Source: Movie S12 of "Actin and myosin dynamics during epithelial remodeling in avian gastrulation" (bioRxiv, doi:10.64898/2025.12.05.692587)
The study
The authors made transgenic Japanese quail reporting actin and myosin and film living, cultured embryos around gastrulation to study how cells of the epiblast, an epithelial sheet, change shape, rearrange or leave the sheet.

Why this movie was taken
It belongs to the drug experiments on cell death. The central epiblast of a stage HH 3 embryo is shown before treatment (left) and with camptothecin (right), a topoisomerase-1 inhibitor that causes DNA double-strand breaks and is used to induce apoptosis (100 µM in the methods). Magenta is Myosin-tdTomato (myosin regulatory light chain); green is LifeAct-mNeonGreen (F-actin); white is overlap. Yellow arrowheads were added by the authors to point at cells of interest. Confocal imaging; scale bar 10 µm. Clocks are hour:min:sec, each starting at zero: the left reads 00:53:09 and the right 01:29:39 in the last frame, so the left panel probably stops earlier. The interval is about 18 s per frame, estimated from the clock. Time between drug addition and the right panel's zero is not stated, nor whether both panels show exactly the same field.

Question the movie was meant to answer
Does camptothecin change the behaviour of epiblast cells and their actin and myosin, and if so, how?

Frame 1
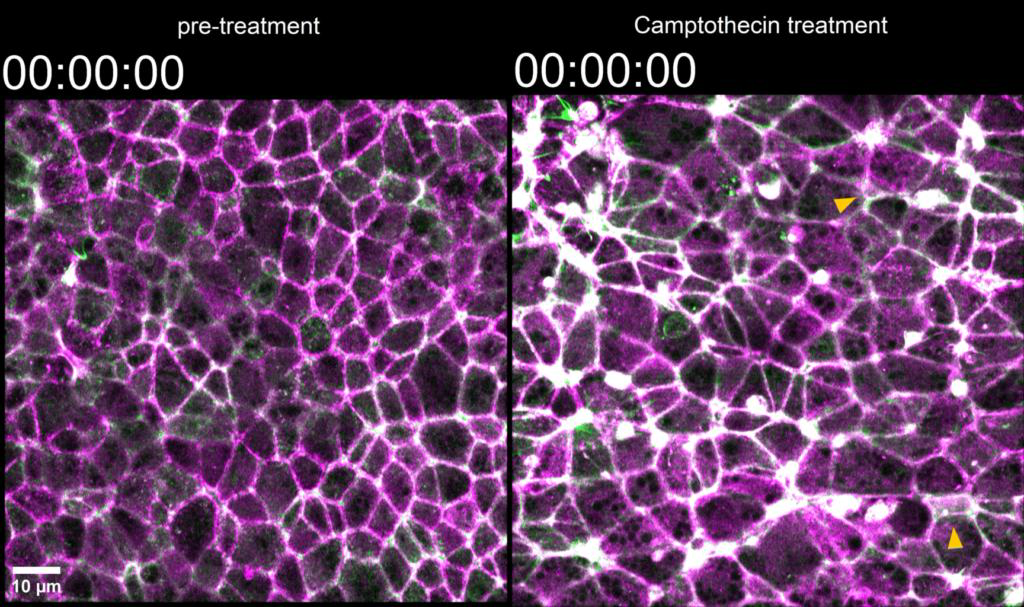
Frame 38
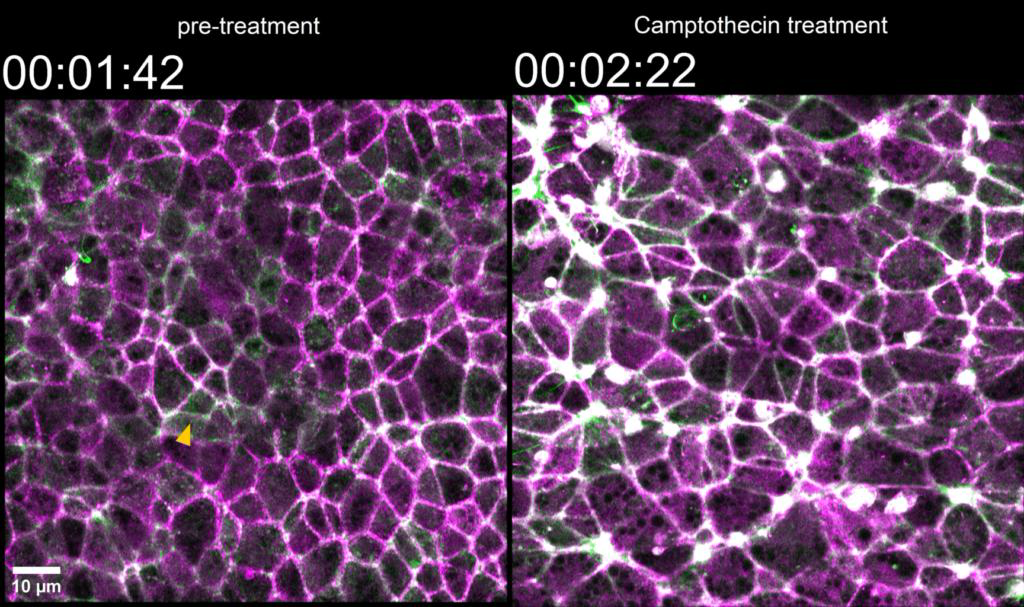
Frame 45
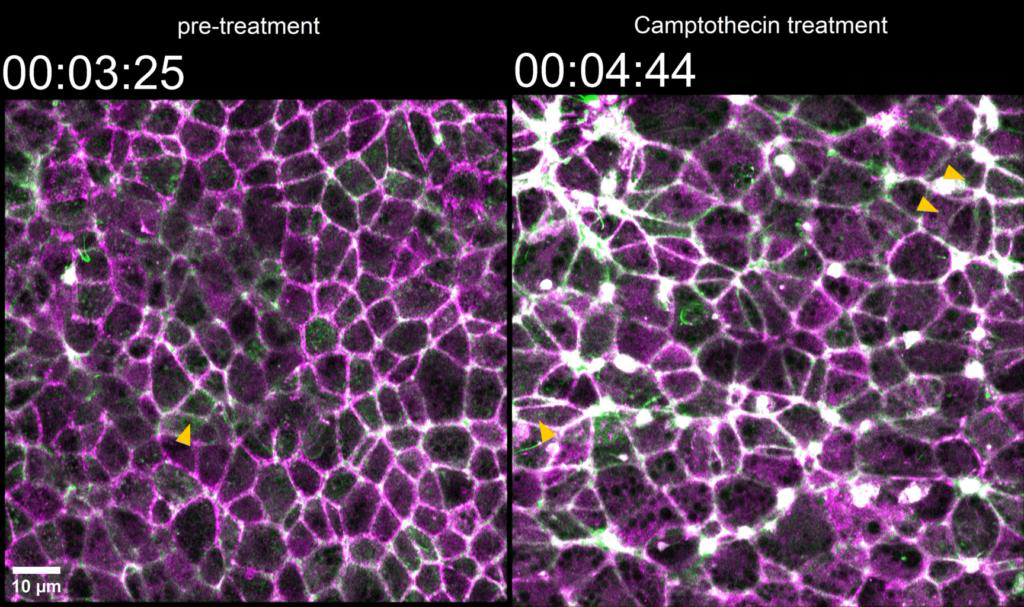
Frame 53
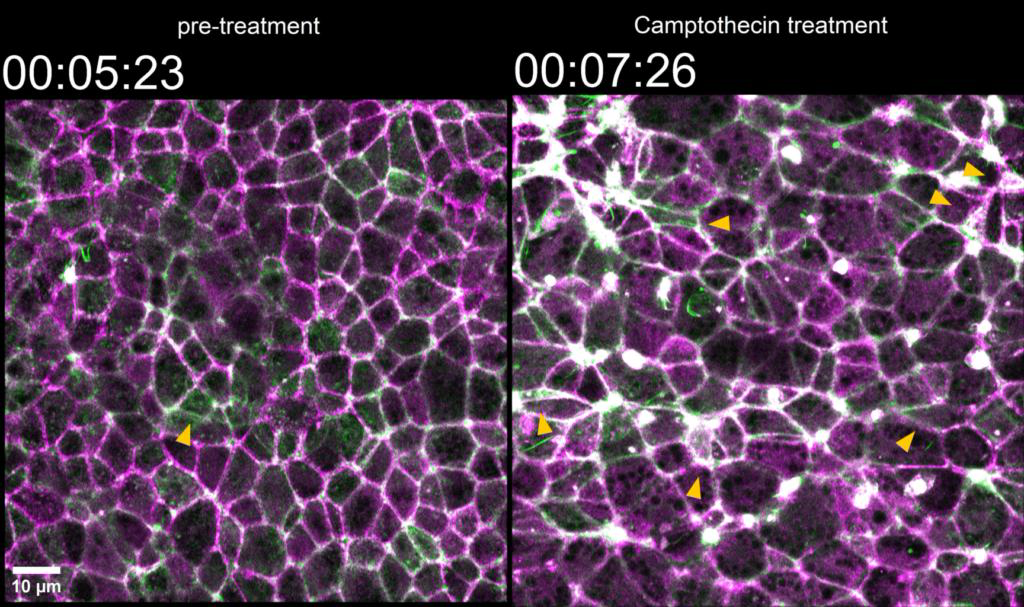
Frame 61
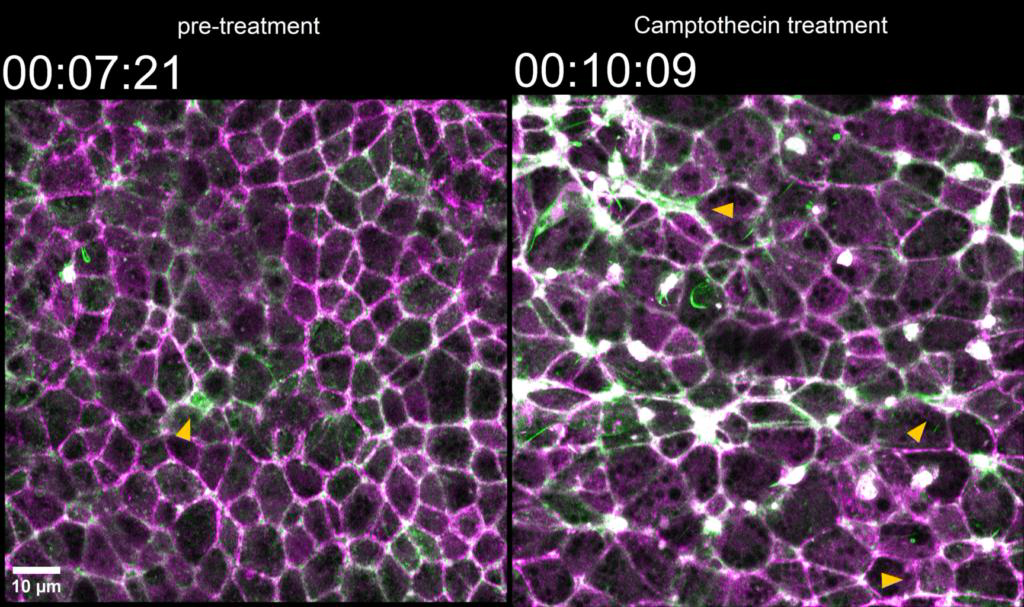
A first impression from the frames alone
A long-lived compact remnant seems to sit inside a neighbour that later becomes punctate and collapses. Frames: a dense actomyosin body beside the ring-bearing cell elongates and gains LifeAct (frames 43-110). At about the same place it is a crescent against a junction (119-141), then a LifeAct crescent inside a complete cell outline (152-186). That outline then holds myosin-rich puncta and haze (194-220), and this cell fills and condenses to a node with lobes (220-237). Established: embryonic epithelial cells in other species can engulf apoptotic neighbours. Inference: engulfment, digestion of the cargo, then loss of the host cell, perhaps because the cargo or the clearance burden harms it. The notes treat the remnant and the later collapse as unrelated. Continuity is judged by position in sampled frames, and a body lying above or below the cell would look similar.

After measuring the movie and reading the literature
Corpse remnant's supposed host did not collapse
In one drug-treated quail embryo, a compact remnant of actin and myosin moves across cell borders and settles within the outline of a neighbouring cell, but the bright collapse thought to be that neighbour dying is most likely in a different, small cell beside it.

The first reader proposed that a corpse remnant was engulfed by a neighbour, digested, and followed by the neighbour's death. This is one remnant and one host, and the tests that would show engulfment (z-stack, membrane or phagosome label) cannot be run on a projected movie.

The first part is there. After correcting a large drift, one bright actomyosin body can be followed from about frame 36 to 196. It starts at a vertex near the ring-bearing cell, lies as a rod within a large cell's outline, is pressed against the junction below, and at about frame 148 enters the outline of a myosin-rich cell, where it becomes a fading LifeAct crescent beside a rounded rim.

The later links fail or weaken. Myosin spots in the host rose before entry (1.8 to 4.1 per frame) and stayed at 3.1-4.6 afterwards; because most controls fell, the host's excess did grow. The collapse is most likely in another cell. A small polygonal cell abuts the host, with its own border to at least frame 208. Between frames 222 and 230 LifeAct in its footprint rises from 57 to 190, while the host footprint goes from 42 to 59. The node sits where the small cell had been, and a punctate magenta region remains beside it through frame 282, smaller and lobed. This matches the plaque the authors describe for apoptotic extrusion. The border is poorly seen at 211-220, and some green runs over the host's upper edge at 225-227, so I leave about 20% doubt.

Whether the body was ever inside the host is open. Live images were maximum-projected, so anything above or below appears inside an outline. The authors mark apical myosin debris, and xz views show it at the apical surface. Of 11 bodies within cell outlines, 7 underlying cells were not seen to collapse, 2 did and 2 were unclear. One of the 2, at frames 194-285, is a striking sequence. With rough, assumed denominators, Fisher tests ranged from p = 0.08 to 1.0: no link shown, none excluded.

I judge apical debris likelier (about 55%) than uptake (about 30%). Embryonic uptake is known: more than 20% of apoptotic cells in mouse blastocysts are engulfed by neighbours. The original z-stack at frames 144-230 would decide it. As stated, the finding joins two adjacent events into one story.

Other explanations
(a) Real engulfment by the host without host death, about 30%. For: rounded LifeAct rim at frames 156-192, cargo dimming that begins before the field-wide defocus, and relative haze and puncta growth. Against: no z or membrane label; puncta rose before entry; later dimming overlaps brightness loss.

(b) Engulfment, digestion, then death of the host, about 5%. For: b3 fades in a big cell that later collapses (frames 194-285), and b12 lay in a cell that collapsed at about 170. Against: in the named case the bright plaque is in the neighbour; 7 of 11 cells with a body did not collapse. Fisher tests on rough 2x2 counts gave p = 1.0 (2/10 v 14/64), 0.68 (3/10 v 13/63), 0.26 (4/11 v 13/63) and 0.08 (4/11 v 13/93). These were run before I removed the named host from the collapsed group, and the non-host denominators were assumed (an over-segmenting watershed gave 99-102 objects). They neither support nor exclude a link; cell area was not matched.

(c) Debris below the sheet, about 10%. The paper says debris is expelled both apically and basally. Fits late dimming, not the sharp saturated rod at frames 52-100.

(d) Body and crescent are different objects, about 5%. The track is continuous at 4-frame spacing through 144-156, though shape and intensity change there.

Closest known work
Nearest opened: PMC8085119 (passages): mouse blastocysts; more than 20% of apoptotic cells engulfed by neighbouring blastomeres, with RAC1, LysoTracker and TEM evidence. Same: embryonic neighbours as phagocytes. Differs: internalisation is shown there; quail is not studied. What would be left as new is only live uptake in avian epiblast, which this movie does not show.
Abstract only: PMC13522565, live zebrafish embryonic epithelium clearing apoptotic targets with basal remodelling.
Search abstracts only: PMC4922577 and PMC5712531, Drosophila ovarian follicle epithelium engulfing corpses; PMC7612538, Drosophila macrophage efferocytosis tracked live.
No paper found in which an embryonic epithelial host dies after engulfment (5 searches, not exhaustive).

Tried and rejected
Drift or splice as the cause of the body's shift: rejected; it persists in stabilised crops. Puncta as a digestion product: not supported, because the rise came before entry and one control was as spotty, although the excess over the other controls grew. Link between bodies and collapse, tested backward from 21 arrowhead events and forward from 14 bodies plus A: inconclusive. My first reading of coarse crops agreed that the host collapsed; three-frame-averaged crops and separate regions of interest reversed it.

